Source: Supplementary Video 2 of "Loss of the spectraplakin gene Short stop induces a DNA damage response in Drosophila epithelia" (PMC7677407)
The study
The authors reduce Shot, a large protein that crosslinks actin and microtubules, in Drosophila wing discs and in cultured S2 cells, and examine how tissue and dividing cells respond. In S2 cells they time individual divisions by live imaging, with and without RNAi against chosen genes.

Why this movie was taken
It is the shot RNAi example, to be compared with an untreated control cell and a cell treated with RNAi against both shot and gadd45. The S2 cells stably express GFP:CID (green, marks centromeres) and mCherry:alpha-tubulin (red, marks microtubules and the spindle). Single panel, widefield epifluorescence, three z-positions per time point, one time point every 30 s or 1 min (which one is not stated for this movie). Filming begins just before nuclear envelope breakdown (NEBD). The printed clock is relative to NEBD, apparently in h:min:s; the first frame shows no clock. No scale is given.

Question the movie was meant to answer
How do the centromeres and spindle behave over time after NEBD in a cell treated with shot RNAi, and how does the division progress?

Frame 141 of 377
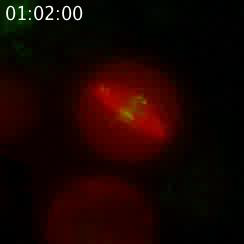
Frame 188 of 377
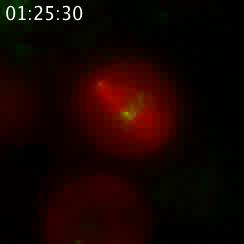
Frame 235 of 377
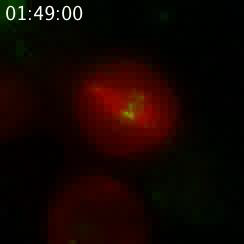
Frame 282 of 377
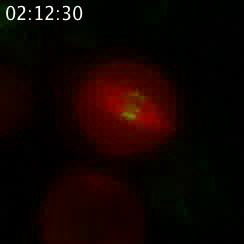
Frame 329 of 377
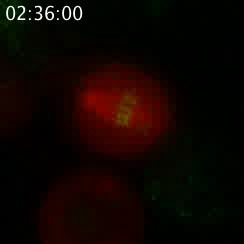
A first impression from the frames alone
A small GFP:CID spot stays at one pole for about two hours. Seen: a small spot recurs at the extreme outer tip of the same pole whenever that pole is sharp (for example frames 141, 172, 188, 205, 269, 301). It is not seen at the second pole, and the spot keeps to the tip as the spindle lengthens and turns. Inference: an uncongressed chromosome is trapped at or behind the pole, monotelic, syntelic or unattached, and could alone sustain the checkpoint. The main alternative is a centrosomal or aggregate GFP signal on one pole. Bleed-through from tubulin is less likely, since the brighter early aster had no such spot.

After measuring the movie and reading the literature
A stray centromere-like dot parked at one pole
In the one filmed cell lacking Shot, a centromere-like green dot appears beside the chromosome group about 27 minutes into division and then sits at the tip of one spindle pole for about two hours, which may mean that one chromosome did not line up.

What this claim needs most cannot be tested here: DNA, Mad2, a centriole marker and counts across cells. The result is one of one shot-RNAi cell, against none in one control and one double-RNAi cell.

A small green dot does recur at one spindle pole. Along the spindle axis, pole 1 exceeds the off-axis threshold in 73 of 264 frames between 71 and 334, pole 2 in none. Focus flips between the poles and explains part of the low rate. Aligned averages show the dot in every block to frame 334, and nothing comparable on the other side.

It begins earlier than the first reader thought. Pole 1 is bright but bare in frames 53-66, when a centromere lies at the pole-facing edge of the cluster. A separate dot appears at frame 71, 27 minutes after NEBD, and reaches the pole by about frame 77. The link between the two crosses four frames at another focus and is inferred.

Its colour is firm early and weak later. In frames 71-96 all 15 detections shift toward green. In frames 141-301 only 22-36% do, and red rises as much as green, whereas plate centromeres remain plainly green. A sharp tubulin dot coloured by compression could therefore contribute late, although red peaks near pole 2 produce no green.

I favour an uncongressed or mono-oriented chromosome, at about 60%. The other serious rival is a stray GFP body: one lies outside the nucleus before NEBD, another persists in movie 3, but neither is seen to move to a pole. Centrosomal labelling fits poorly, as the poles of the other cells are clean (0 of 45 and 0 of 63 frames).

The proposal that this dot alone holds the checkpoint is not supported. After frame 334 its ratio to the plate falls from about 0.36 to 0.13 while the plate signal holds, so bleaching is not enough. It may have moved, defocused or joined the plate. Anaphase still does not come in the remaining 21 minutes or so.

Fig. 6B prints this same cell with a faint unlabelled mark near that pole. The passages read describe metaphase arrest and no polar chromosomes; Fig. 7 and the supplement do not add any. The introduction already credits Shot with a role in chromosome alignment, in a study I could not open. The nearest opened paper shows polar chromosomes retaining checkpoint proteins in fly cenp-meta mutants (PMC4058087). What remains new is one cell, of a known kind, whose plotted arrest may have included an unaligned chromosome.

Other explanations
1. Non-chromosomal GFP body carried to the pole, about 17%. For: an extranuclear green dot near (162,140) exists before NEBD and to about frame 27, and a dim dot in movie 3 persists through anaphase off the chromosomes. Against: the main-movie body lies on the pole-2 side and is not seen to travel; the polar dot first appears beside the centromere cluster.
2. Sharp tubulin dot made yellowish by video compression, about 12%. For: in frames 141-301 red rises as much as green, blue rises too and Cr mostly does not fall. Against: frames 71-96 are green in 15 of 15; pole-2 red peaks give no green, though they may be less sharp; bright asters before frame 66 show no dot.
3. Centrosomal GFP, about 8%. Against: no dot at bright pole 1 in frames 53-66, none ever at pole 2, none at the poles of two other cells. One-pole labelling or an unseen plane cannot be excluded.
4. Chromatid released by cohesion fatigue, about 3%. Against: the dot is separate at about 27 min, before any long metaphase.

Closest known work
Nearest opened: PMC4058087. Drosophila cenp-meta mutant neuroblasts keep unaligned chromosomes at poles with Mad2 and BubR1, and are delayed. Same: lasting polar kinetochores with delay in fly cells. Differs: gene, cell type, and those cells enter anaphase. Left as new: only this one shot-RNAi cell with a candidate polar centromere.
PMC7677407 (source, opened in passages): same cell, arrest timed; dot not described in them.
PMC3149067 (opened): chromosomes scatter after prolonged metaphase in human cells through partial cohesion loss; here the dot is separate at about 27 min.
PMC5372006 (congression review): search abstract only, not opened.
The authors' earlier Shot study (ref. 15) was not found in the open collection; it may already show polar chromosomes.

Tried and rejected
Colour leakage as the sole source: rejected for frames 71-96 (15 of 15 green); not rejected for 141-301. Bleaching as the cause of loss: not supported, since the plate signal holds while the dot falls; this replaces my first draft's suggestion. Repeated frames: none. Focus as the cause of one-sidedness: pole 2 has no dot even when relatively brighter. Centrosomal label: not seen at the poles of the other two cells. Pre-NEBD extranuclear dot as source: lost after about frame 27-29, unlikely but not excluded. 'Control max' values in a check include plate edges and were not used.

